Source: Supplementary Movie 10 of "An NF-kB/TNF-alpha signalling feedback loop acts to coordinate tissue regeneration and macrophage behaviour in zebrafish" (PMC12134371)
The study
The authors cut the tailfin of anaesthetised zebrafish larvae behind the notochord, film macrophages in the living animal, and test what NF-kB, TNF-alpha and the TNF receptors do in their response.

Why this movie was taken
It is the wild-type sibling (tnfrsf1a +/+) in a comparison with heterozygotes and mutants for TNF receptor 1a (allele sa8496); no drug is mentioned. Macrophages are magenta, probably the fms:gal4; UAS:NfsB-mCherry reporter used elsewhere in the paper. The injury is at the top. Lines are Imaris tracks of single macrophages; the colour bar at lower right is labelled Time. Single panel with a grid and a small overview inset at lower left. No labelled scale. The printed clock runs from 0:00:00 to about 28:38:55, but the paper describes filming for 4 h after amputation, so real timing is uncertain. Larval age is given as 3 days in the results and 2 days in the methods.

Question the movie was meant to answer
How do macrophages move in an injured tailfin when TNF receptor 1a is intact?

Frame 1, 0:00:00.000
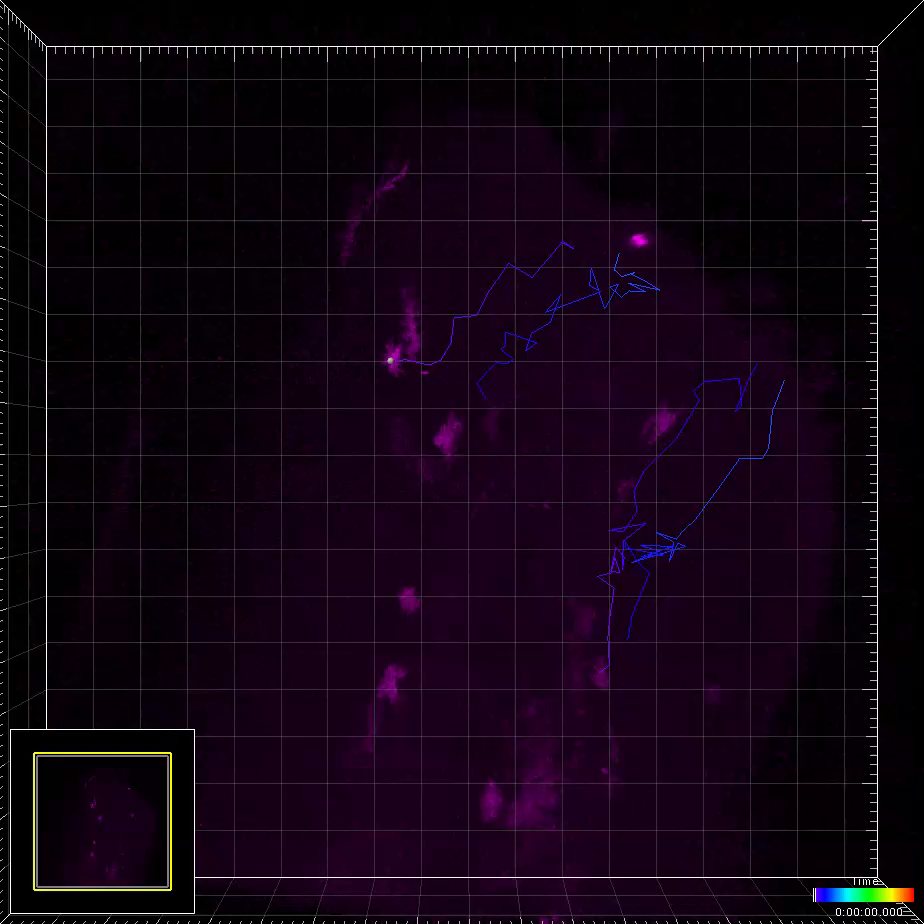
The system is the cut tailfin of a living zebrafish larva: a thin epithelial fold around a loose core, patrolled by macrophages that carry the reporter, probably mCherry. From other work, damaged cells and wound epithelium release hydrogen peroxide, nucleotides and chemoattractants. Macrophages crawl through the tissue toward these cues by actin-driven protrusion, clear debris and regulate inflammation and regrowth. Some make TNF-alpha, which can act through TNF receptor 1a on macrophages and their neighbours, partly by activating NF-kB. This larva has both receptor copies intact, so it sets the reference for how macrophages reach, explore or leave the wound; it cannot by itself show what the receptor does.

At the start, recruitment looks limited. About a dozen labelled cells or patches are scattered through the fin and toward the trunk, with no dense band along the cut. Their shapes suggest different states: several are irregular and branched, one is stretched thin along the fin's side near the wound, and one near the wound edge is compact and bright, perhaps rounded up. The tracks already drawn are paths still to come, in the early part of the time scale. They mix directed runs with tight back-and-forth stretches, so they preview searching as well as travel, but no cell has yet been seen to move.

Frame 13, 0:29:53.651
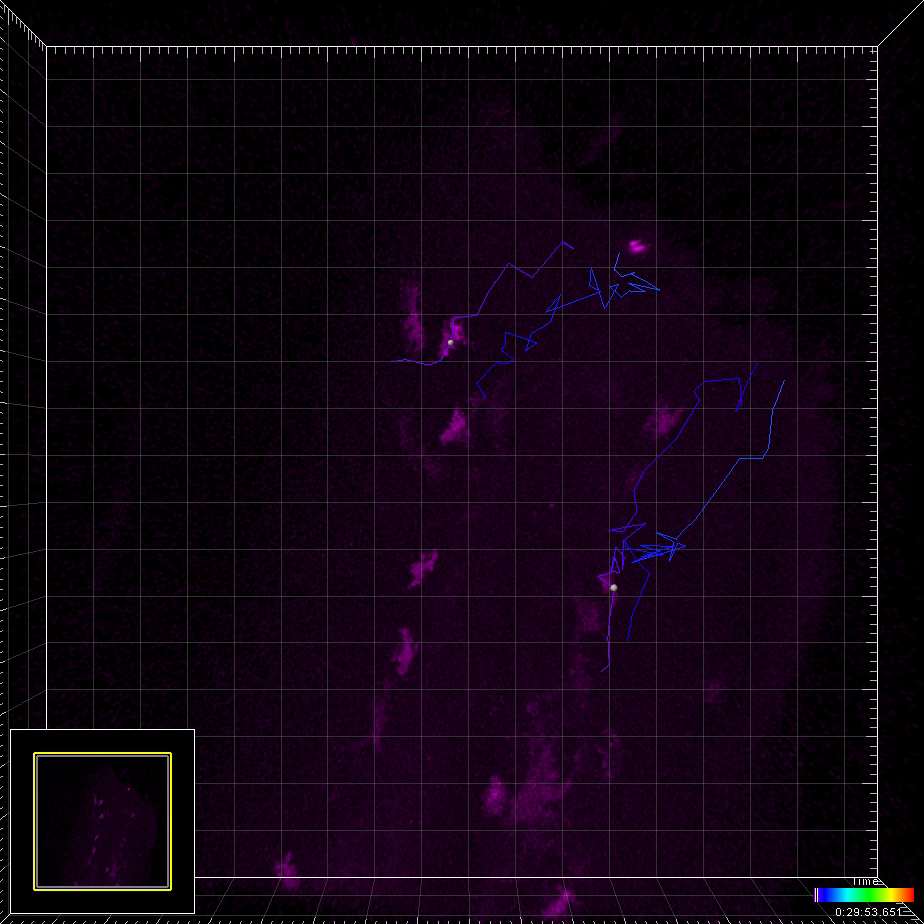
Some macrophages have begun to crawl toward the wound, each starting at its own time. The tracked cell nearest the cut holds its place against an elongated neighbour for about half the interval, then pulls away and heads across the fin and slightly woundward, showing that the branched patch was two cells. The other tracked cell advances more steadily up the fin, by a few cell lengths. Two untracked cells farther back also shift woundward and lengthen, as expected if actin protrusions lead and the rear is drawn in. The uneven timing probably reflects differences in local cues or cell readiness.

Not every cell responds: the elongated neighbour and one near the opposite fin edge barely move. Another briefly extends a process woundward and withdraws it, probably sampling its surroundings. The compact cell at the wound edge stays put. Two cells appear at the trunk end, possibly arriving recruits. The thin cell along the fin's side fades from view; it may have left the imaged depth.

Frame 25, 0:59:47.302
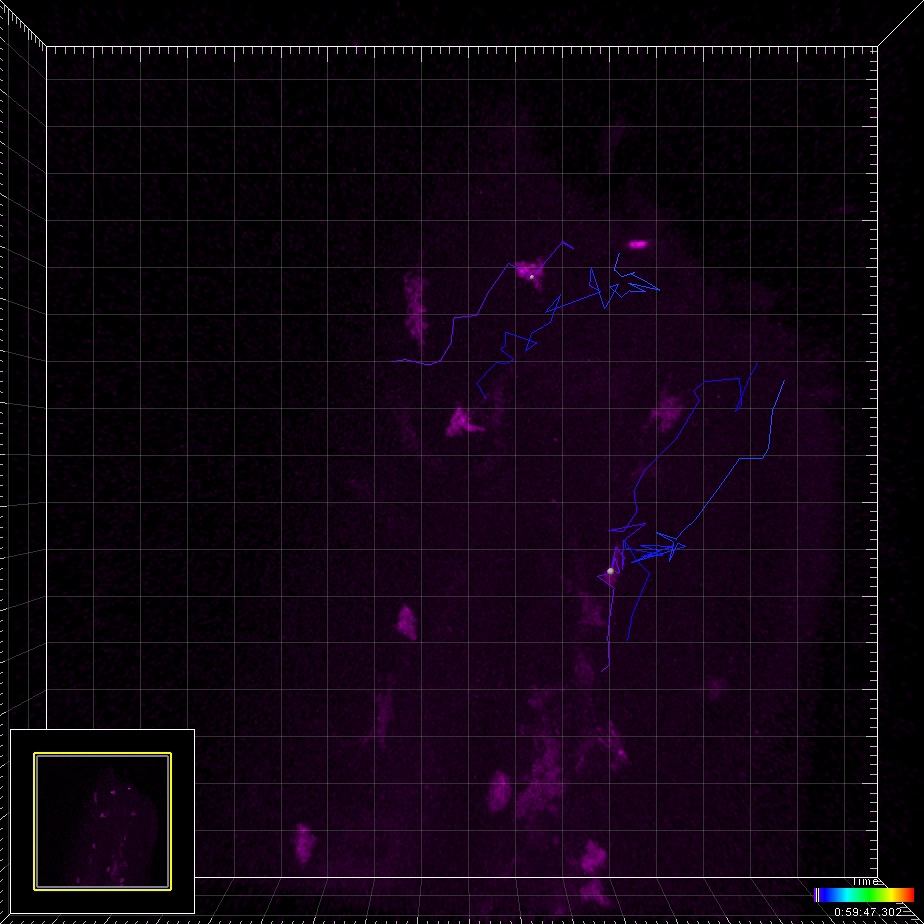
Recruitment is now splitting by cell: one macrophage migrates persistently while others search in place. The tracked cell nearest the cut crosses several cell lengths of fin toward the wound margin, then drops back slightly at the end. It repeatedly remodels into branched and forked shapes, as expected if competing actin protrusions form and one wins to set each turn.

The second tracked cell loses its earlier steady advance and shuffles back and forth with almost no net gain. The macrophage behind the leader also stays put but extends a process woundward, retracts it and later pushes one sideways, so it is motile without travelling. Weak or conflicting cues could explain both.

Farther back, one cell moves woundward and toward the fin's side, breaks into faint spots and disappears; it probably left the imaged depth, though death cannot be excluded. Cells at the trunk end edge farther into the fin, supporting continued arrival. The elongated cell and the compact wound-edge cell remain in place.

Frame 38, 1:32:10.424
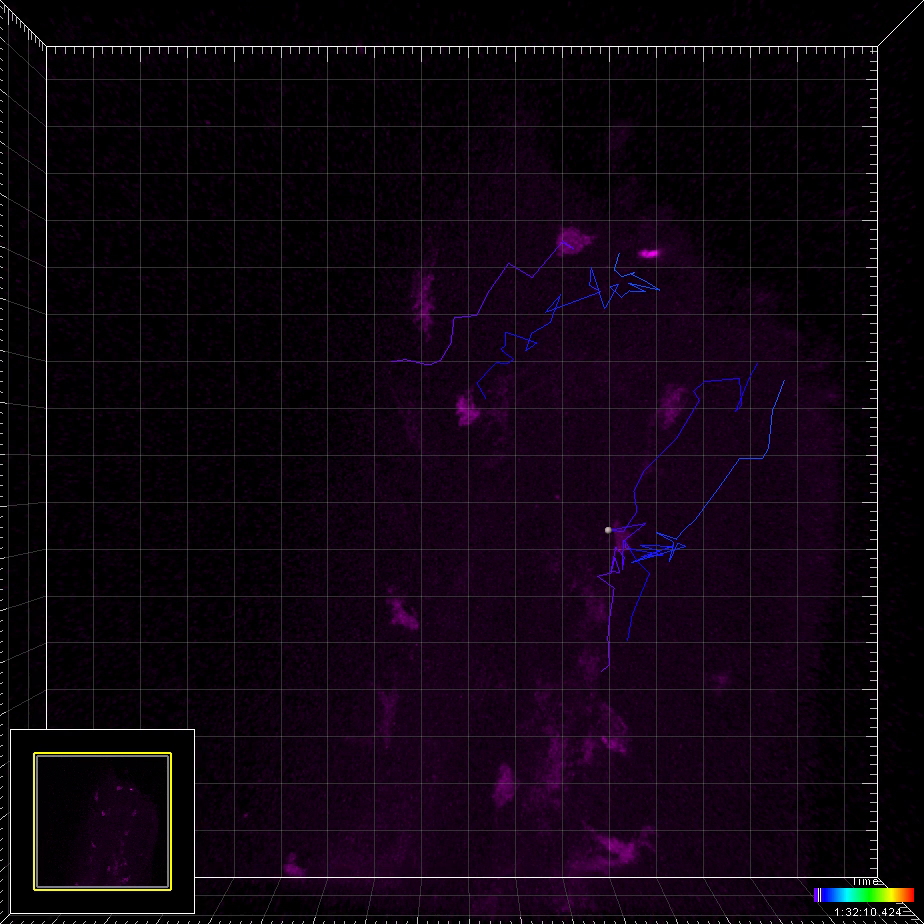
The leading macrophage has switched from travelling to staying at the wound. It reaches the margin early in the interval, stops, draws in its branches and becomes a rounded disc, briefly ring-like with a dim centre. It later pushes a blunt process toward the compact bright cell. Rounding fits a loss of front-rear polarity once local attractant no longer gives a clear direction. The dim centre could be a nucleus or a large vacuole; engulfment is possible, but no uptake is visible.

The second tracked cell keeps reversing, dropping back midway and then shifting woundward and sideways, for only a small net gain. The macrophage behind the leader reshapes its arms on the spot, so stalled cells remain motile. Its slight woundward shift is not clear crawling, because stationary cells are also being carried slowly that way as the fin shifts.

Near the trunk, one cell retreats out of view and reappears farther back, while another spreads long branches. Traffic there is therefore two-way, which tempers the earlier reading of steady arrival. No crowd has formed at the cut.

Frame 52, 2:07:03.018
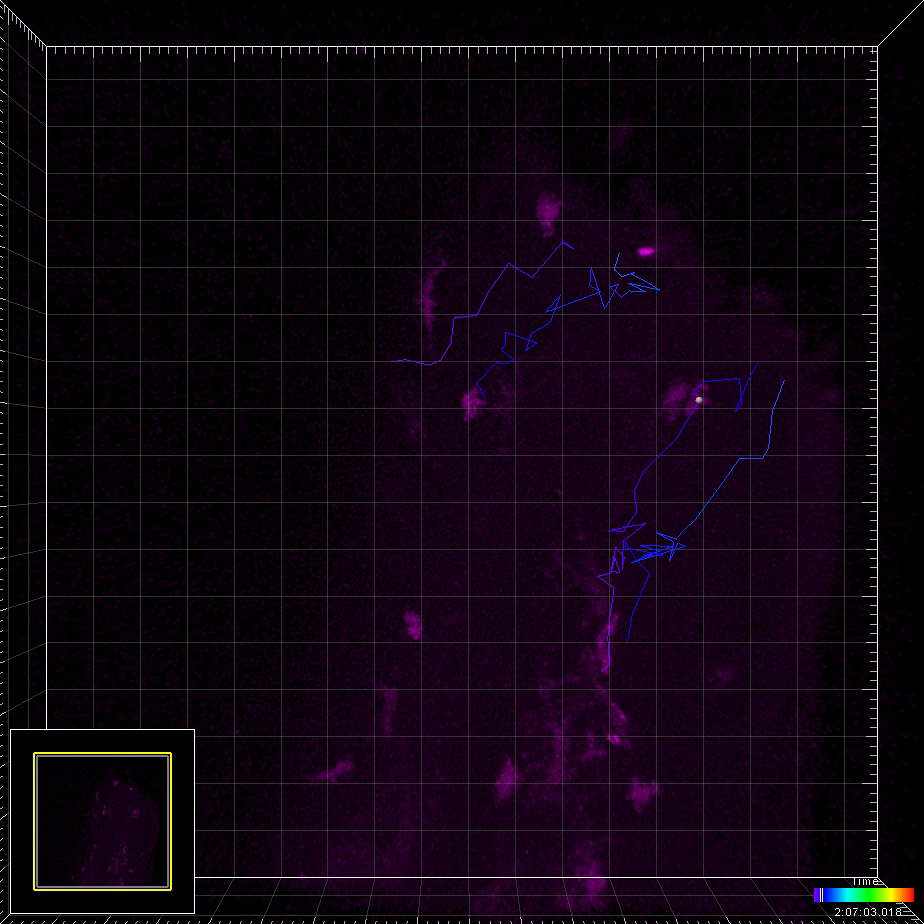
The second tracked macrophage has switched from searching to a directed run, so its earlier reversals were a pause rather than a failure to respond. It leaves its shuffling site, stretches into a slim shape and crosses about four cell lengths of fin woundward in roughly half an hour, almost straight, ending against the resident macrophage near the opposite fin edge. That stable polarity suggests one actin-rich front has won, perhaps because a cue strengthened or reached it late; attraction to the resident cell is also possible.

Behind it, another macrophage extends out of the group near the trunk, lengthens and reaches the start of the same route. A shared gradient or an easy tissue path could guide both. More cells appear and move along the fin's other side, supporting continued supply from the trunk.

The leader's stop at the wound proves temporary. It first sends a narrow process toward the compact bright cell, stops short of it and withdraws, then re-forms processes on its other side and moves farther toward the margin. It seems to have sampled that cell's surroundings and turned away, so engulfment gains no support. The elongated neighbour only thins and extends woundward.

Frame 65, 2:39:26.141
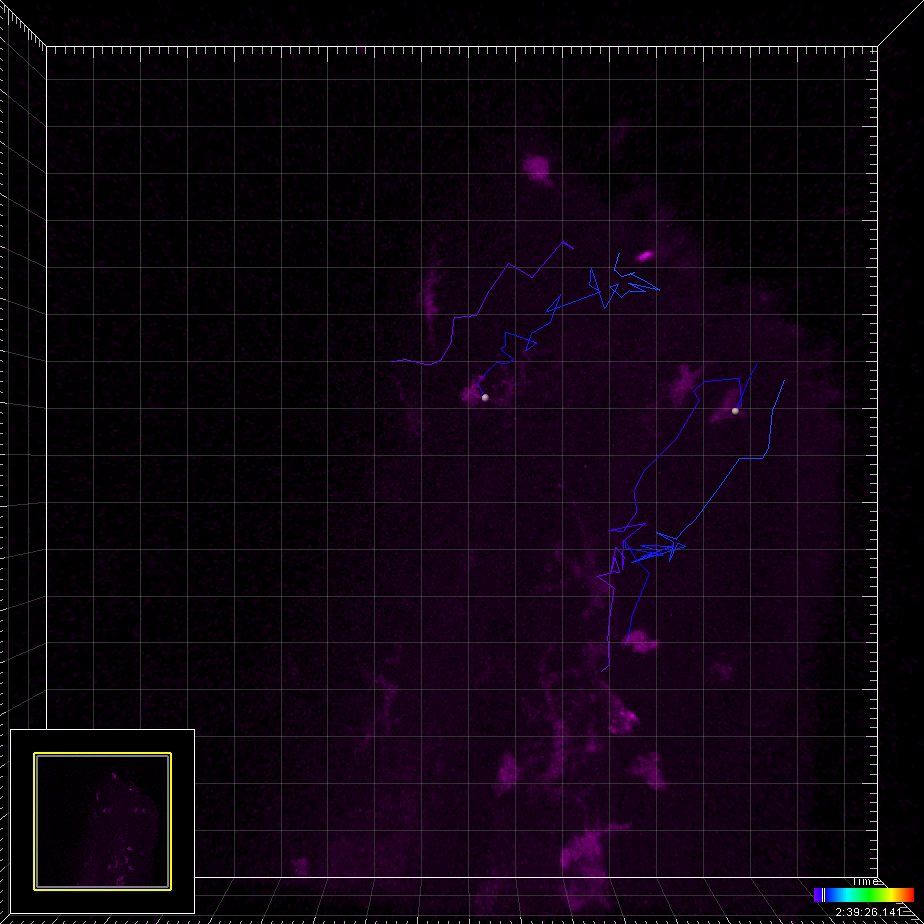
Arrival near the cut is followed by local exploration rather than settling. The second tracked macrophage leaves the resident cell it had reached, slides past it toward the fin edge, then turns and backs up slightly toward the trunk. That brief meeting weakens the idea that the resident cell was its target; a shallow or changing cue near the margin could make it re-steer. The leader instead advances to the outermost tissue and ends rounded again, so it alternates between moving and resting.

The macrophage that had lengthened out of the trunk-side group does not follow the same route directly, as I had suggested. It first pulls back into a compact shape, then branches and moves sideways and woundward, probably replacing one actin-rich front with another. The cell behind the original leader is still reshaping in place; its slow woundward shift matches that of stationary cells, so the fin is probably carrying it. On the opposite side, one macrophage shifts slightly and disappears, perhaps out of depth. Branched cells gather at the trunk end, but still no crowd forms at the wound.

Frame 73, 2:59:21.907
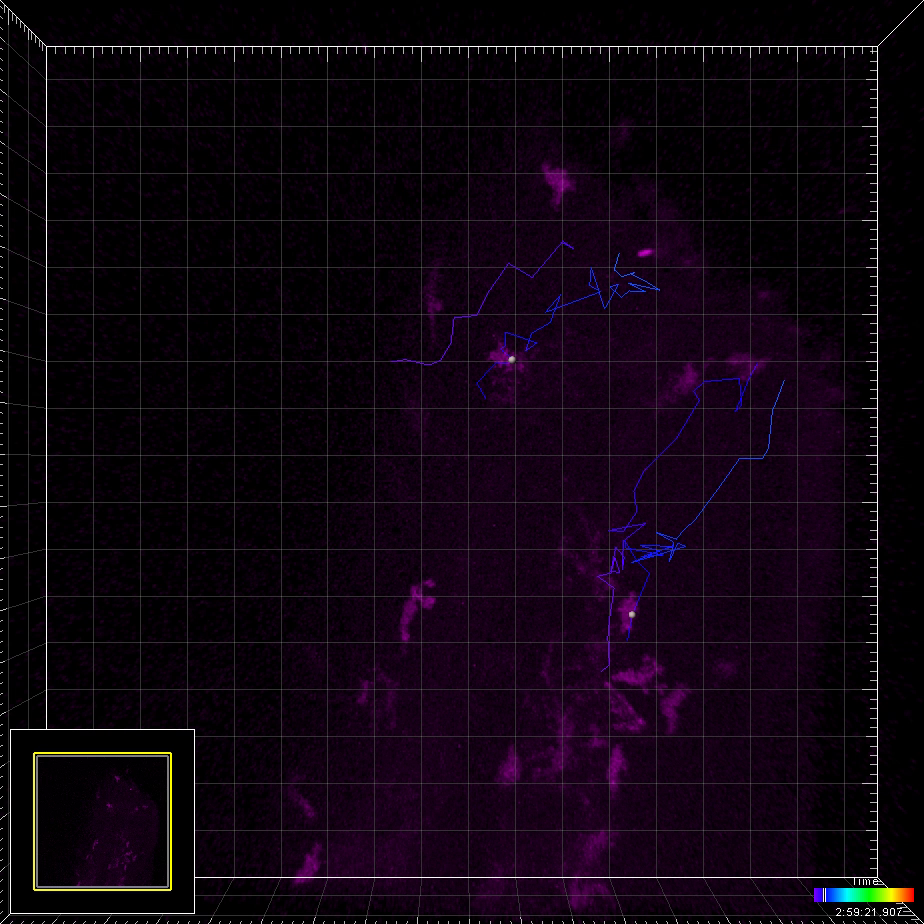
More macrophages come into view from the trunk, mainly along the fin side where few had been travelling. There, faint spots give way to a long macrophage with a forked front pointing woundward. It surfaces close to where a macrophage had vanished some 20 minutes earlier, so it may be that same cell returning to the imaged depth rather than a new arrival. Three more cells or fragments appear behind it and are better candidates for new recruits, so a shared cue or tissue route is plausible.

The macrophage behind the original leader, now tracked, finally converts its reshaping into about one cell length of woundward travel, clearly more than the fin's own slow shift, then pauses with its arms spread. The cell near the opposite fin edge reverses its slight retreat and stretches toward the margin; its track ends, but the cell remains. The leader re-forms arms after rounding and drifts slightly back from the outermost tissue.

In the trunk-side group, macrophages lengthen, touch and separate; one starts woundward, though crowding obscures which cell it was. The compact cell still hardly moves, and no crowd forms at the cut.

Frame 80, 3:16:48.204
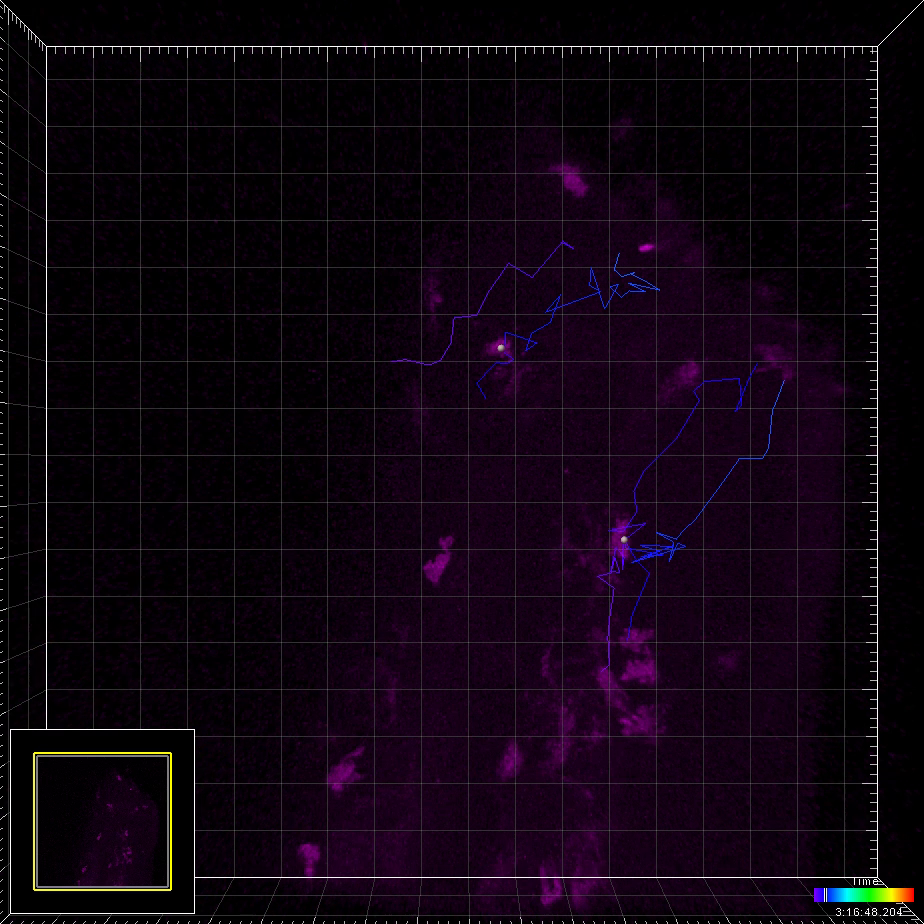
Recruitment along the fin side proves sustained, with macrophages advancing in stretch-and-contract cycles. The forked front cell straightens into a long woundward shape, then gathers into a compact body and pushes out a new leading process, for about one cell length of gain. That sequence fits actin-driven extension followed by actomyosin pulling in the rear. A second cell runs woundward behind it, slows and branches, while another enters from the trunk end. Two fainter neighbours fade, probably out of depth.

The macrophage that left the trunk-side group, now tracked, stretches sideways and woundward, then veers to the spot where the second tracked cell had shuffled. Shared use of this site hints at a local tissue feature or cue. Behind it, the group rearranges into a tight cluster of ruffled cells, one moving up toward its departure point.

The macrophage behind the original leader draws in its arms and moves little. Nearer the cut, the leader rounds and then lengthens again, while the cell near the opposite fin edge moves farther outward. The wound margin remains sparsely occupied.

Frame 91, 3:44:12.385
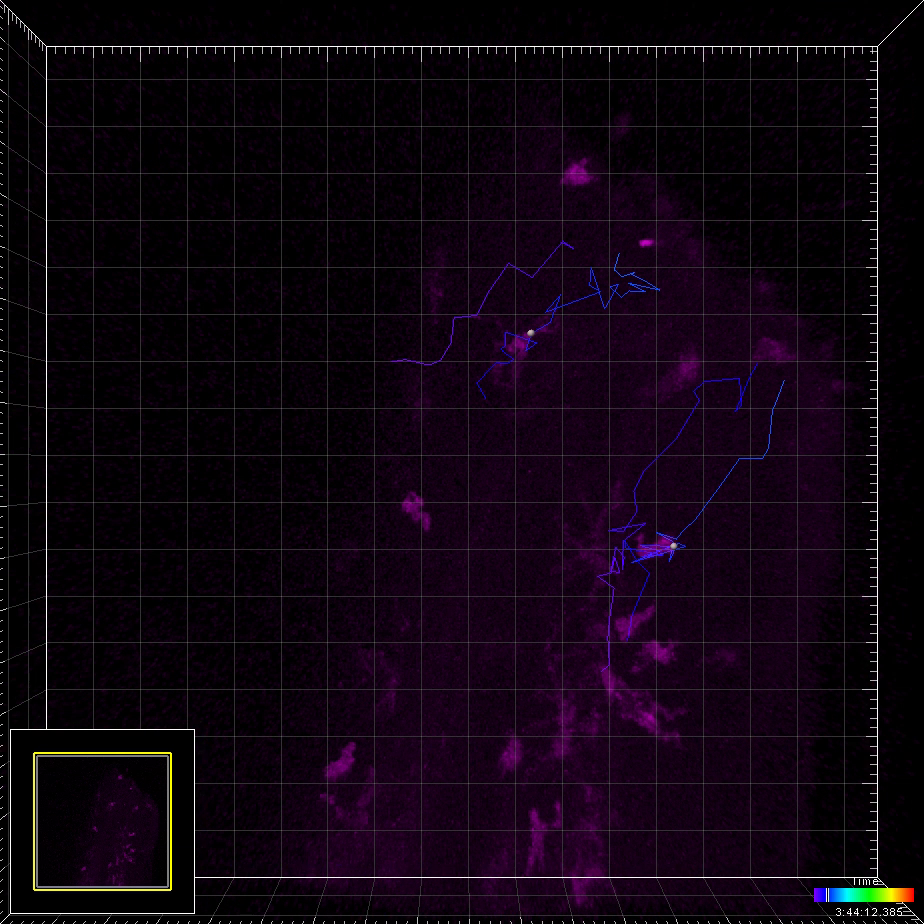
Macrophages here are mostly testing directions, and extending woundward does not commit a cell to migrate. A branched macrophage from the trunk end stretches woundward until it meets, or nearly meets, a compact resident neighbour, reshapes beside it, then pulls back most of the way. Contact could have collapsed its leading front, as contact repulsion does in some other migrating cells, but loss of the cue would look the same.

Along the fin side, the lead macrophage first shortens and forks without progress, then lengthens woundward and gathers up ahead, repeating its stretch-and-contract cycle. The cell behind it stretches and shortens in place, so advance there is no longer shared.

The tracked macrophage at the shared shuffling site waits, then swings sideways, partly back and out again, strengthening the case for local trapping or conflicting cues. Behind it, clustered cells spread arms and two edge woundward. The macrophage behind the original leader makes a small back-and-forth advance, while the leader compacts near the margin, which remains sparsely occupied.

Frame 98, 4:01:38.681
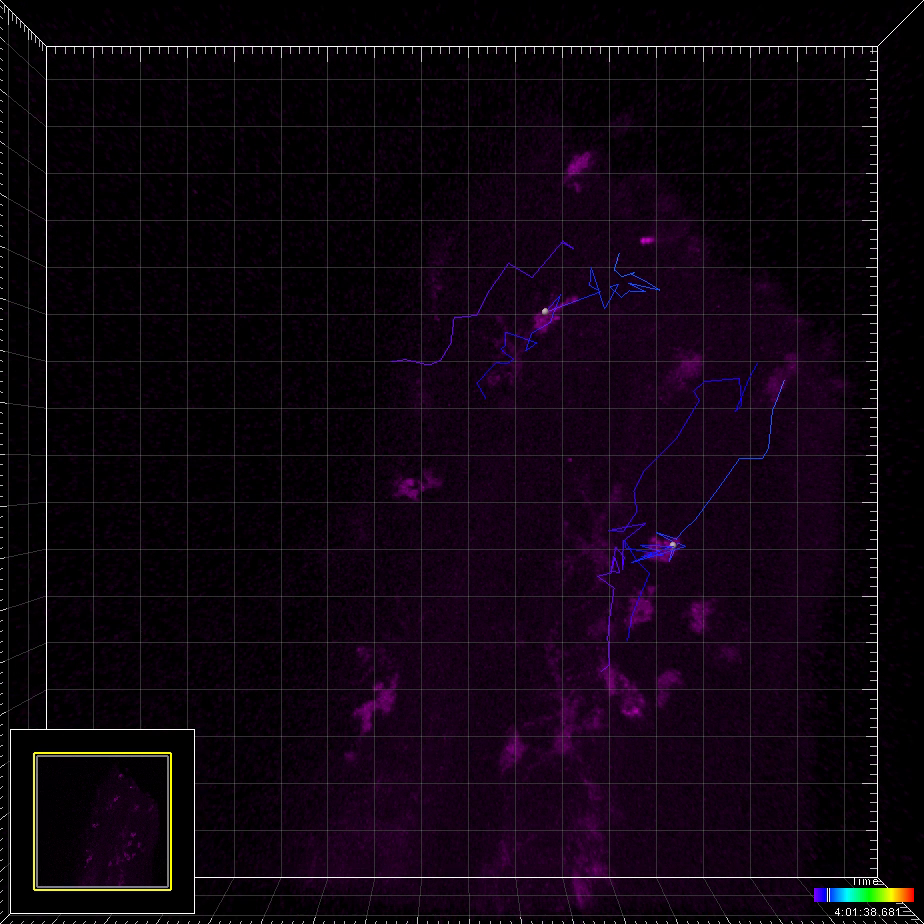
Woundward movement resumes along the fin side and behind the original leader, while other macrophages still search. The second fin-side cell, recently stalled, stretches and crawls about one to two cell lengths woundward. The cell ahead of it fades, then reappears in almost the same place with spread arms. That return fits a brief shift in depth and shows that disappearance need not mean death.

The tracked macrophage behind the original leader lengthens into a slim shape and advances about a cell length, then gives back about half of it while a thin process reaches onward. Its long reshaping did lead to travel, but an extended front is only partly followed by the rest of the cell. The one at the shuffling site rounds up and swings back and forth without net gain.

In the cluster behind it, a long, branched body curls into a crescent and separates into two, probably two touching macrophages parting rather than a division. A neighbour crawls sideways, then woundward, so the cluster is dispersing. The trunk-end cell completes its retreat out of view, and the leader only reshapes. About six labelled cells lie in the outer fin, much as at the start, so four hours of traffic have not yet crowded the wound.

